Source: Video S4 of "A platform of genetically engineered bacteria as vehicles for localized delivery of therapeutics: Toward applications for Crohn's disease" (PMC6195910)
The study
The authors engineer E. coli to sense nitric oxide (NO), a marker of gut inflammation, and use it to control swimming and release of a therapeutic protein. Swimming is controlled through CheZ; cells without CheZ tumble continuously. Hmp is the bacterial enzyme that removes NO by converting it to nitrate.

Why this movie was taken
The text says only that videos of Δhmp samples are supplied, and this is probably one of them. The file has no descriptive caption, so the exact strain (hmp deleted alone or with cheZ, with or without a CheZ plasmid) and whether the NO donor (DPTA/NONOate, usually 50 µM) was added are unsure. Single panel: bright cells on a dark field, probably E. coli W3110 carrying the pT5G plasmid, which makes eGFP only to show the cells. Cells for motility videos are resuspended in chemotaxis buffer. 93 frames; frame interval not stated, no clock. Scale bar 50 µm.

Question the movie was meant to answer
Do bacteria lacking hmp swim, tumble or stay in place under the condition filmed?

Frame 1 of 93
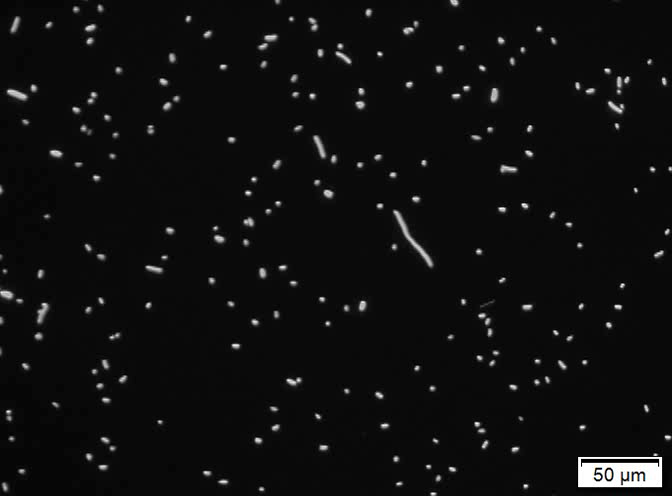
These are *E. coli*, probably W3110 lacking Hmp, whose cytoplasm is filled with eGFP that only marks the cells; the flagella are invisible. Each cell normally swims using several rotary motors driven by the proton motive force. Counterclockwise rotation bundles the flagella for a run, while phosphorylated CheY switches motors clockwise and causes a tumble. CheZ dephosphorylates CheY, so cells without it tumble constantly. Hmp normally converts NO to nitrate. Without it, any NO present would persist longer and could inhibit the respiratory oxidases that sustain the proton motive force, so the cells might lose motility altogether rather than merely tumble. The movie tests which behaviour occurs, although the *cheZ* genotype and NO donor are uncertain.

The population is dispersed, mostly as single short rods, with a few adjoining cells that may be dividing or simply touching. Several rods are elongated and one filament reaches roughly 40 µm, so these cells have kept growing without separating. NO or DNA damage could block division, but plasmid burden or culture age could too. Most cells appear compact rather than streaked, which hints at little fast swimming, although exposure time is unknown. One faint, thin streak could be a swimmer or debris. A single frame cannot distinguish running, tumbling and immobility.

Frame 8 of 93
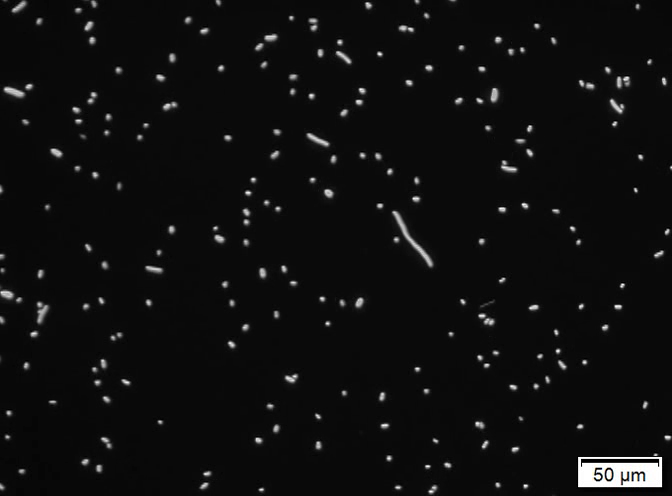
Most of the population is staying in place, but at least two cells are probably swimming with powered motors. A short rod near the upper right of the population travels about 29 µm in a nearly straight line, at a very even 4 µm per frame, with its body pointing along its path, while its closest neighbours barely move. Far to the left, another short rod covers about 20 µm on a heading nearly at right angles to the first. Two such different headings past attached cells are hard to explain by one drift, so both look like runs with bundled flagella rather than tumbling. Some other cells shift roughly 5–14 µm in different directions, and some change heading or orientation, as weak swimming, tumbling or Brownian motion could produce. Without the frame interval these slower movements remain unresolved.

The long filament stays fixed, probably stuck to the glass. An elongated rod nearby turns about 40° around its middle, more slowly toward the end, so it is free to pivot but gains little distance. One adjoining pair comes apart, suggesting those cells were touching. The faint streak never moves, so it is not a swimmer.

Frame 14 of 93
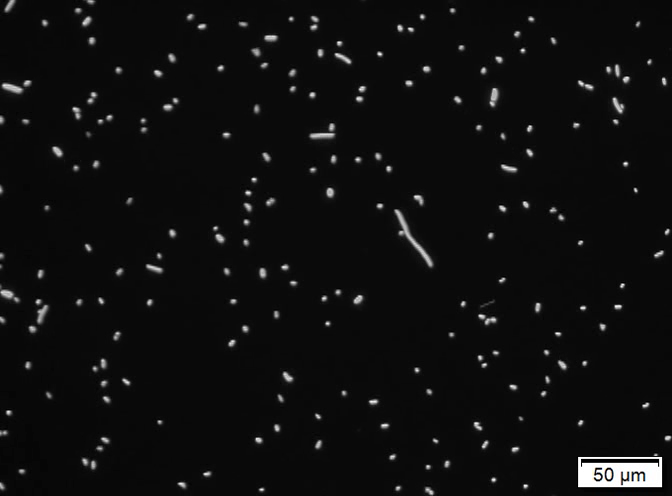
The run that began earlier continues, which is now the strongest sign of working flagellar motors. The short rod at the upper right swims a further 37 µm, so it has gone about 65 µm on a gently curving course with its body mostly along the path. Its jumps are either about 4 or about 8 µm, and cells moving elsewhere lengthen their jumps at the same frames, so the gaps between frames are uneven here and its true pace is nearly constant. Brownian motion or tumbling would not keep such a pace and course. A second rod, left of the elongated rod, covers about 20 µm along a gently curved path, while its near neighbour gains only about 6 µm. Cells elsewhere creep in different directions, which argues against one uniform flow.

The elongated rod turns about 20° in a single step, then only wobbles by a few degrees. That step falls in a longer gap, but thermal rotation of a cell this long, about 14 µm, should still be slow, so flagellar torque or local flow is plausible.

Several small cells drift up to larger ones. Above the filament, two cells separated by about 11 µm meet and pivot while touching, perhaps sticking briefly. The filament stays fixed. Complete paralysis is now unlikely for the whole population, and this cell at least does not tumble continuously.

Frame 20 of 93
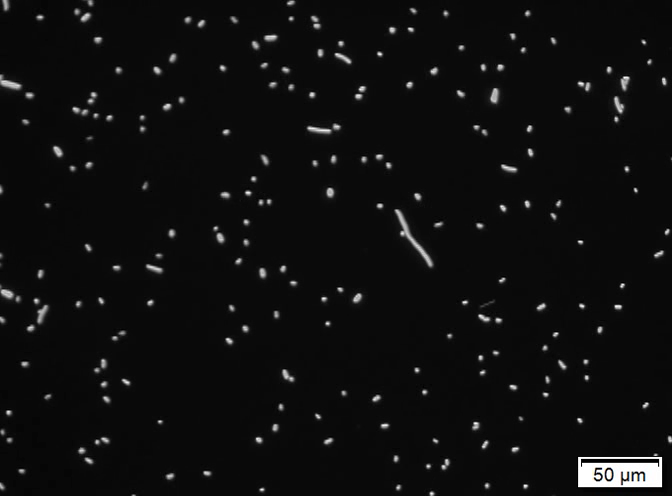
A minority of cells now look actively propelled, and the case for some working flagellar motors is stronger. Three short rods around the elongated rod and the filament each gain about 15–20 µm, at roughly 3–4 µm per frame, while heading in different directions. Their headings persist or bend gradually, which one shared flow would not produce and random Brownian steps rarely would.

The pair that met above the filament separates: one cell stays while the other heads off and curves through nearly a right angle, so their contact was brief. Rods swimming close to glass often curve this way, because body and flagella counter-rotate against the surface, but a gentle reorientation is possible too.

The elongated rod shifts only about 4 µm and tilts slightly as its small neighbour slides past its end. Many cells, including the filament, remain fixed, probably attached. Complete paralysis now seems unlikely for the whole population, but the strain's tumbling bias is still unresolved.

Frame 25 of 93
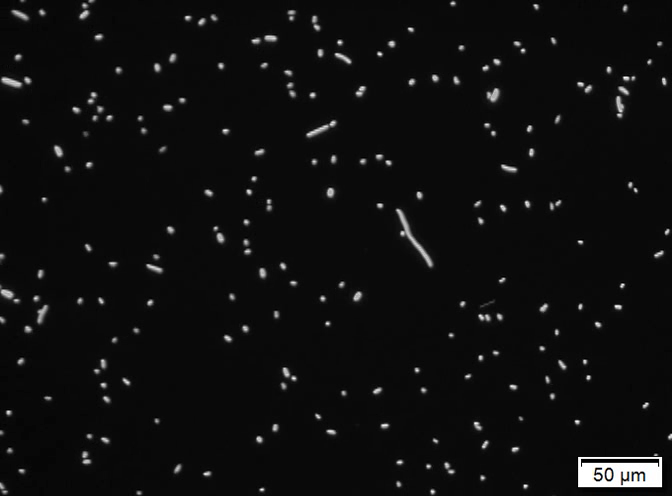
Motility stays mixed: two rods run, some cells turn without getting far, and much of the population is still probably stuck. A short rod to the right of the filament covers about 28 µm on a nearly straight heading. Its jumps are about 4 µm or about 8 µm, and the longer ones fall where cells elsewhere also jump further, so the frames are unevenly spaced and its thrust is probably steady. Drift seems unlikely because a cell just ahead of it barely moves. Far to the left of the elongated rod, another rod covers about 26 µm on a different heading, which also fits self-propulsion.

A different rod below and left of the elongated cell changes its long-axis angle at nearly every frame, yet shifts only about 6 µm. Frequent clockwise motor switching could produce this tumbling-like behaviour, but Brownian rotation remains possible.

The elongated rod swings about 30° around its middle, mostly in three frames, then pauses. The small neighbour at its tip moves with it, so the two are touching and either cell's flagella could supply the torque. Coexisting runs and turning in place do not yet identify the *cheZ* genotype.

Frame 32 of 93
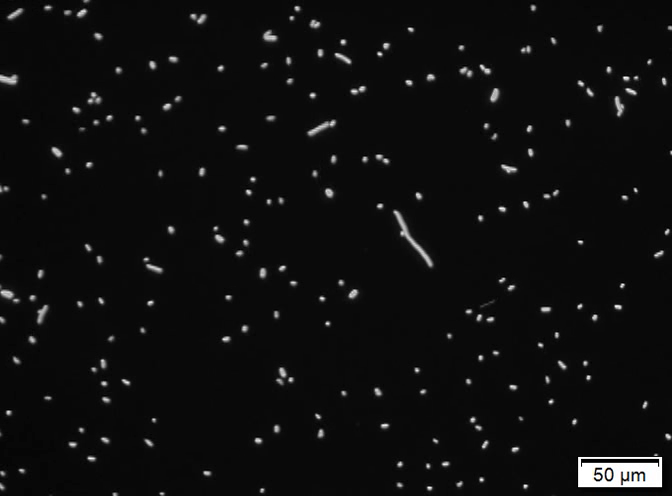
Some flagellar motors are still working: runs continue without frequent tumbles in several cells. The rod that ran to the right of the filament carries on for a further 20 µm or so, for about 55 µm in all, and another rod far to the lower left covers about 25 µm. A short rod above and to the left of the elongated rod follows a smooth arc, turning from roughly downward to sideways over about 21 µm. Such steady curving fits swimming near glass better than constant tumbling. A second small cell leaves the flank of a thick rod at the upper right and travels about 19 µm almost straight, ending close to another cell. The thick rod stays put, and these headings differ, so a shared flow is unlikely.

The elongated rod rocks back and forth by about 10° with little net turn, which switching motors or thermal motion could explain. Its small neighbour now barely moves, so it is probably stuck to the glass and tethers the rod's tip; this makes my earlier idea that this cell supplies the torque less likely.

Many cells, including the filament, remain in place. Failed motors and surface attachment would look alike here.

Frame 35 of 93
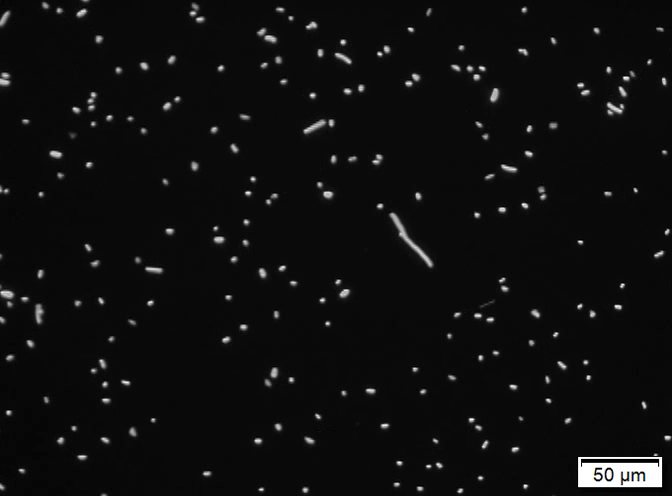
Many loose cells now gain ground in roughly the same direction, so slow fluid flow is probably carrying part of the population. Across separate areas they shift about 4–10 µm in three frames, while attached single cells between them stay put, which rules out a moving stage. Passive drift could therefore account for some of the modest displacements here, and run lengths along this direction are weaker evidence of flagellar thrust.

A few cells outpace the drift. One small rod leaves the flank of a stationary larger rod and covers about 15 µm, mostly in two frames, aligned with its path. Another gains about 16 µm. Swimming with the flow is plausible, but uneven flow is possible. A touching pair between the elongated rod and the filament pivots through roughly a right angle.

The elongated rod slides about 3 µm off its neighbour, so that cell was not a lasting tether. The filament is not wholly fixed, as I had said: its upper arm swings about 3 µm while its lower end holds, probably anchored there.

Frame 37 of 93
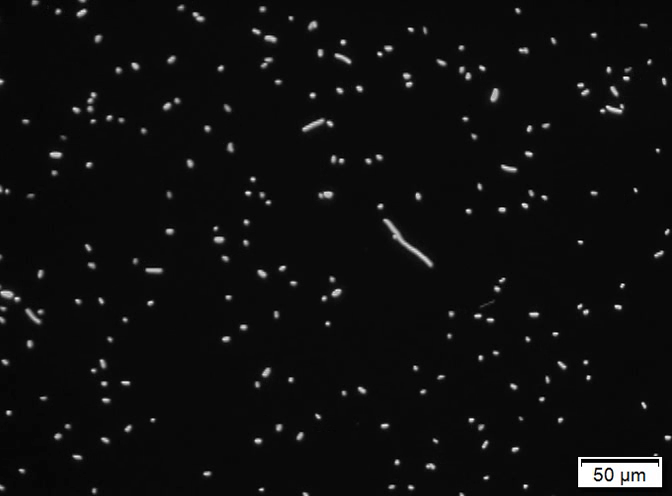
A slow drift is still carrying loose cells, and it probably moves the filament too. Many cells in different areas shift about 5–9 µm the same way, while attached cells beside them hold still. The filament's upper end swings about 6 µm more in that direction while its lower end stays put, as a passive arm anchored at one pole would. Its swing therefore need not reflect flagellar activity.

A few cells depart from the drift, which still favours some working motors. One short rod well above the filament moves about 12 µm along its long axis, nearly crosswise to the drift. Another, left of the elongated rod and further down, gains about 9 µm across and slightly against it. Local eddies or settling remain possible.

Touching cells also separate: below the elongated rod, one cell of a pair leaves with the drift while its partner stays, so it was probably loosely held. An elongated rod at the far left turns about 40°, but flow torque could do that, so this turn says little about tumbling.

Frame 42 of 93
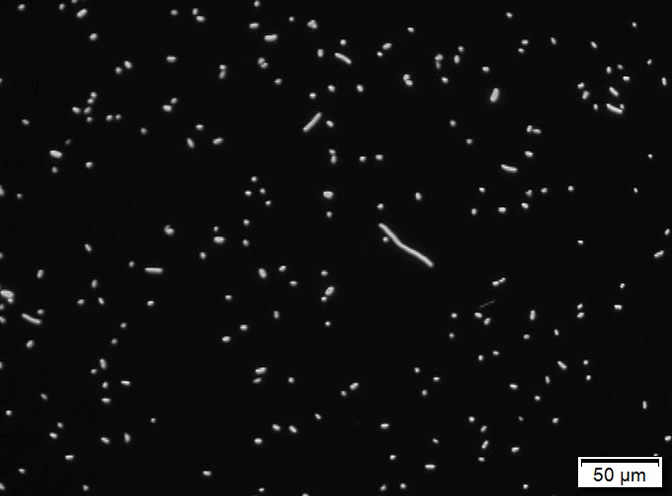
The slow drift persists, but some cells still move in ways it does not explain, so a few flagellar motors are probably working. Loose cells shift about 5–9 µm in the drift's direction past attached neighbours. Against that background, one rod left of the filament covers about 20 µm crosswise, at a steady pace once the uneven frame gaps are allowed for and with its body along its path, until it meets a stationary cell and begins to slip around it. It looks fainter than the attached cells, so it probably swims slightly above them. Between the elongated rod and the filament, a small cell passes around the flank of a fixed larger rod, then leaves crosswise, about 13 µm in all. Swimming explains both best, though swirling flow or settling is possible.

Other rotations are less telling. The filament turns about 5° further with the drift, its upper pole moving about 4 µm while the lower pole holds and its kink stays the same, so the whole cell pivots passively rather than bending. The elongated rod turns about 20°, mostly in one step, its tip leaving the small fixed neighbour; flow or motor torque could do this. A rod beside the faint streak turns nearly 90° without gaining ground, consistent with tumbling or Brownian rotation. The *cheZ* genotype remains unresolved.

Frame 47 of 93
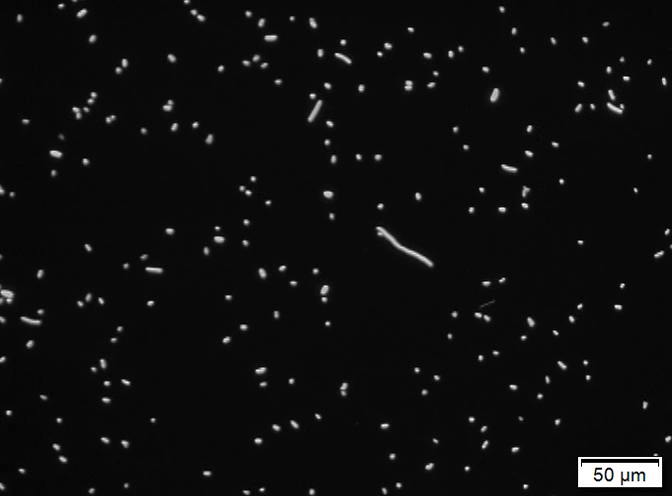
Some flagellar motors still work, because a few cells move across or against the drift that carries other loose cells. The rod that had met a stationary cell, far to the left of the filament, slips around that cell and runs on about 17 µm, obliquely to the drift and with its body along its path. The obstacle therefore delayed and deflected it without capturing it. To the upper left of the elongated rod, one short rod leaves its partner and covers about 15 µm upstream, mostly in three frames, while the partner slips slightly downstream. Near the curved rod at right, another cell gains about 10 µm upstream. Self-propulsion explains these better than uniform flow, though an eddy is possible.

The elongated rod, which had mostly pivoted, advances about 7 µm roughly lengthwise and turns about 15°. Its flagella may be pushing it, but a small cell below moves a similar distance in almost the same direction, so local flow could carry both.

Left of the filament, a cell passes a stationary one without sticking, gaining about 13 µm downstream. The filament pivots slightly further and its upper pole meets a small cell. Turning in place elsewhere still cannot identify a CheZ-related tumbling bias.

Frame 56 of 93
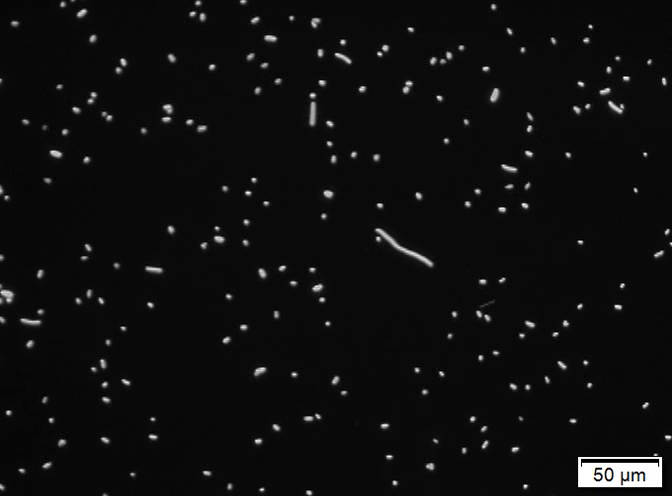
A few flagellar motors are still working: one small rod above and to the left of the elongated rod swims about 25 µm along an arc. It starts against the drift, passes close beside a fixed cell and then curves back. Attached neighbours hold still, and no single flow direction gives that path. Curving near glass fits better than continuous tumbling, though an eddy is possible. Meanwhile many loose cells shift only about 5–11 µm, more of them with the drift than against it.

The elongated rod tilts about 15° one way, then swings back about 40° until nearly perpendicular to the drift, mostly over four frames, before pausing. This reversal suits switching motors or fluctuating flow better than steady flow torque. A thick rod below and left of the filament also turns through at least 45°, gaining little ground.

The filament's pivoting has nearly stopped. The small cell touching its upper pole slips around the end and comes off, so that contact was loose.

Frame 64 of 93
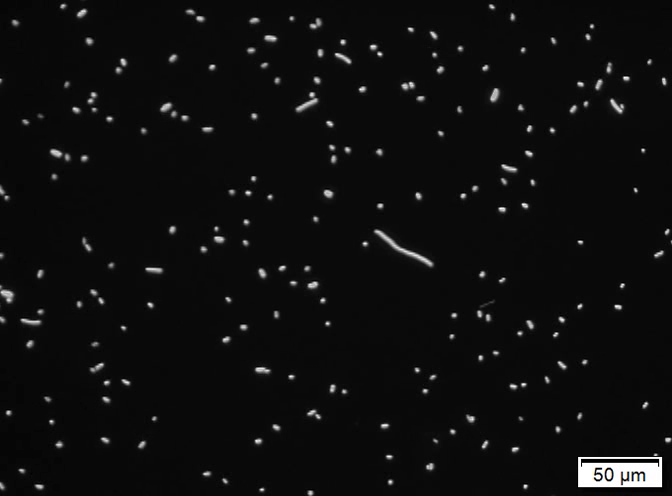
The elongated rod now swings mostly as a drift-driven arm, so its turning again says little about its motors. Its upper tip stays beside the small fixed cell while the free end sweeps downstream by roughly 70°, mostly in the first three frames. It then swings back about 15°, as weak motor torque, thermal motion or uneven flow could produce. The free end blurs early in the swing while the tip stays sharp, suggesting rapid pivoting during exposure or tilting out of focus. The tip may be loosely held there, by its neighbour or the glass.

Self-propulsion remains likely in a short rod to its left. That cell barely moves at first, then heads crosswise to the drift, aligned with its path, covering about 17 µm in all before nearly stopping. Intermittent thrust fits, though local flow is possible.

The cell freed from the filament's tip drifts about 8 µm away, while the filament hardly moves.

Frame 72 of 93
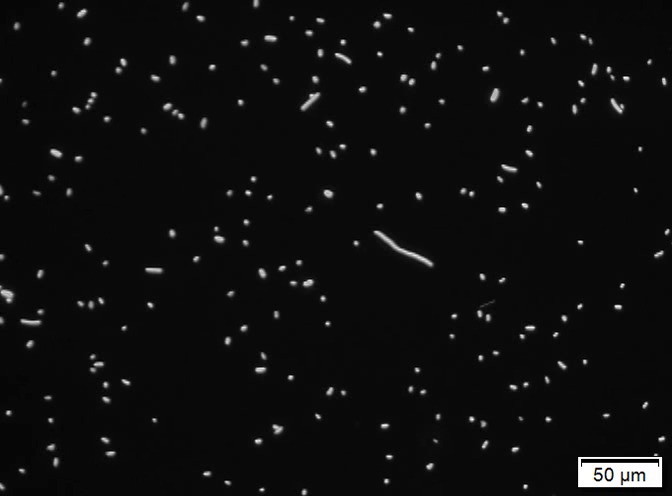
At least one cell swims vigorously, while most drift or stay attached. Far to the left, a slender rod slips off the end of a stationary rod and covers about 40 µm on a gentle curve, at a steady 4 µm per normal frame gap and with its body along its path, before slowing. It goes partly downstream, but much faster than the loose cells around it, so flagellar thrust fits best. Also at the upper left, what looked like one thick rod proves to be two touching cells: one stays while the other leaves, covering about 20 µm crosswise to the main drift. It is probably swimming too, though other loose cells drift obliquely. Below and left of the filament, another cell leaves its partner and travels nearly 20 µm, largely downstream, until it meets a third. That path is weaker evidence of swimming.

The elongated rod turns about 15°, mostly in one step, with its two ends moving a few micrometres in different directions, so its tip is not firmly held. Either motors or uneven flow could turn it. A short rod to its left turns nearly 90°, swinging back once and gaining little ground, as tumbling or Brownian rotation could produce.

Above the filament, two cells touch briefly and separate, so contact still does not mean lasting adhesion. The filament stays still.

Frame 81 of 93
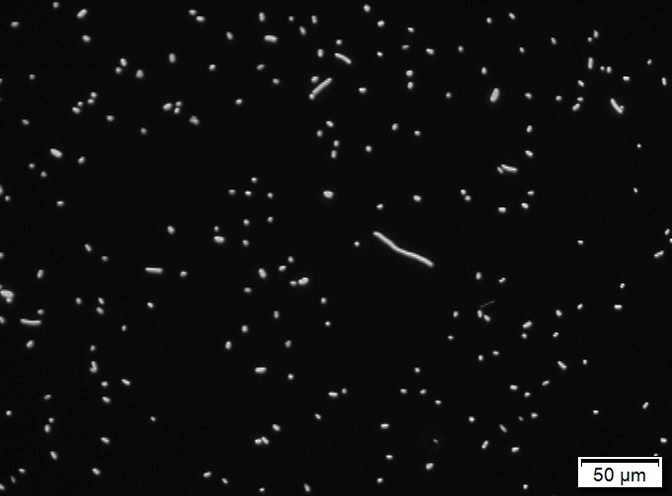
One cell now shows what looks like a run, a reorientation and a new run. Well above the filament, a short rod gains about 10 µm while slowing, turns its body and heading through roughly 90° within about a frame, then covers about 26 µm on the new heading at a renewed pace near 4 µm per normal frame gap. A tumble through motor switching would do this, although its flagella are unseen and a brief contact with the glass could also turn it.

The elongated rod probably still has working flagella, because it slides lengthwise instead of only pivoting. It gains about 10 µm, mostly in the first three frames, obliquely against the earlier drift. It passes a small fixed cell that lay beside its upper end and stops with its lower end against that cell. Lengthwise thrust fits better than passive drift, although a local eddy remains possible.

Left of the filament, one cell travels about 25 µm downstream past fixed neighbours and then nearly stops, so flow, swimming or both could carry it. Further down and left, another leaves a larger rod and gains about 18 µm the opposite way, along its own axis, which favours propulsion. A short rod left of the elongated one changes orientation repeatedly and shifts only about 6 µm. The filament stays nearly still, and the *cheZ* genotype is unresolved.

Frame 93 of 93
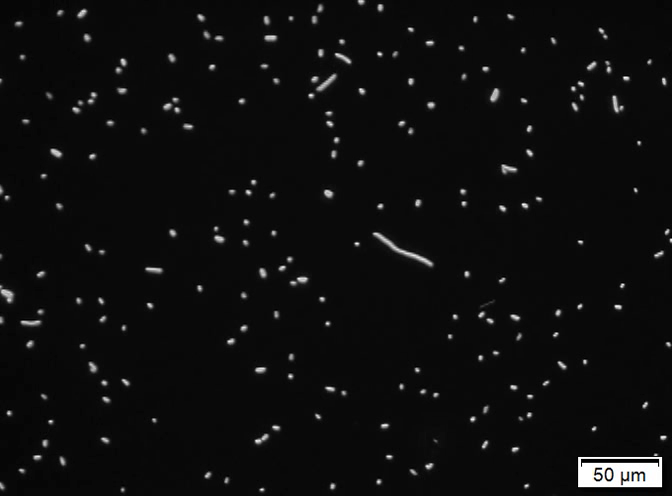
The movie ends with motility still limited: a minority of cells swim, while most stay attached or shift only slightly. Above and to the right of the filament, one short rod lingers near a fixed cell for about six frames. It then passes that cell and covers about 22 µm in four frames, two of them after longer gaps, before slowing. At the upper left, another short rod leaves the flank of a stationary rod and covers more than 25 µm in a smooth, nearly straight run, at a steady pace once the uneven gaps are allowed for and with its body mostly along its path. Neighbours of both stay put, so flagellar thrust fits better than shared flow. Other loose cells gain about 6–10 µm in different directions, so the earlier common drift has weakened or broken up.

The elongated rod slides about 5 µm lengthwise off the small cell at its lower end and rocks by about 15°, as weak propulsion or local flow could produce. To its right, a small cell repeatedly reorients at another rod's tip, by tumbling or Brownian rotation. The filament stays nearly still.

Complete paralysis is unlikely, and sustained runs argue against constant tumbling in every cell. Whether NO was present, or CheZ was missing, remains undetermined.

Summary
These *E. coli*, marked with eGFP, normally swim with proton-driven flagellar motors. CheY-P promotes tumbling and CheZ removes the phosphate. Hmp removes NO, which could otherwise inhibit the respiration that powers the motors. The flagella, NO and CheY-P are not visible here, so they can only be inferred.

The population stayed mixed. Over each stretch of a few frames, about two thirds of the cells moved less than 2 µm and roughly a fifth moved more than 4 µm. A few made long runs: one rod went about 65 µm in frames 1–14 and another about 55 µm in frames 15–29. From frame 32, slow drift carried many loose cells, strongest around frames 33–37 and fading later, yet some rods moved crosswise or against it. Further runs of about 40 µm and 25 µm appeared in frames 64–74 and 88–93.

The elongated rod pivoted early, slid lengthwise late, and ended about 40 µm from its start. The filament pivoted as a whole through about 25° around its lower pole, mainly during the drift and with its kink kept, and was nearly still from about frame 60.

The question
The movie answers this partly. Most cells stay in place or move little, some reorient without gaining ground, and a minority swim. The frames are unevenly spaced, with every second or third gap from frame 8 about twice as long. Once that is allowed for, the best runners keep a nearly constant pace, about 4 µm per normal gap. Cells making large steps also point along their paths, before, during and after the drift, while cells making very small steps do not. Both are expected of flagellar thrust and not of diffusion. A companion movie of the same study (Video S1) has no such runs and another (Video S2) has many more, but their strains are unlabelled here. Complete paralysis of the population is therefore unlikely, and constant tumbling in every cell does not fit. One rod that slows, turns about 90° and runs again near frame 77 may have tumbled, but most turning in place could be Brownian. Attachment also hides whether a fixed cell's motors work. Without the frame interval, strain and NO status, the movie cannot show that losing *hmp* caused the limited motility.

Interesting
1. The filament, roughly 43 µm long, pivots about one pole and then nearly stops. This could mean polar adhesion followed by a second attachment, or simply alignment with a fading flow. I am confident of the pivot, but the adhesion is a guess. Reversing a controlled flow and comparing adhesin mutants or passivated glass would test it.

2. A few cells are much longer than their neighbours, and the filament keeps its kink. Division may have been blocked by DNA damage, NO stress or plasmid burden, and the kink could be a failed division site or a bent wall. The length is clear but its cause is unknown. Staining DNA, membrane and FtsZ, with and without NO and plasmid, would help.

3. Several runs touch or begin at another cell: one swimmer slips around a stationary cell and goes on (frames 41–47), and others leave a rod's flank or end (frames 25–32, 64 and 87). Such contacts may only delay swimmers, or cells may rest there until thrust resumes through motor switching or a change in proton motive force. I am fairly sure these cells propel themselves, but not of why they pause. Timed tracking with labelled flagella and a voltage dye, against non-flagellated controls, would separate these.

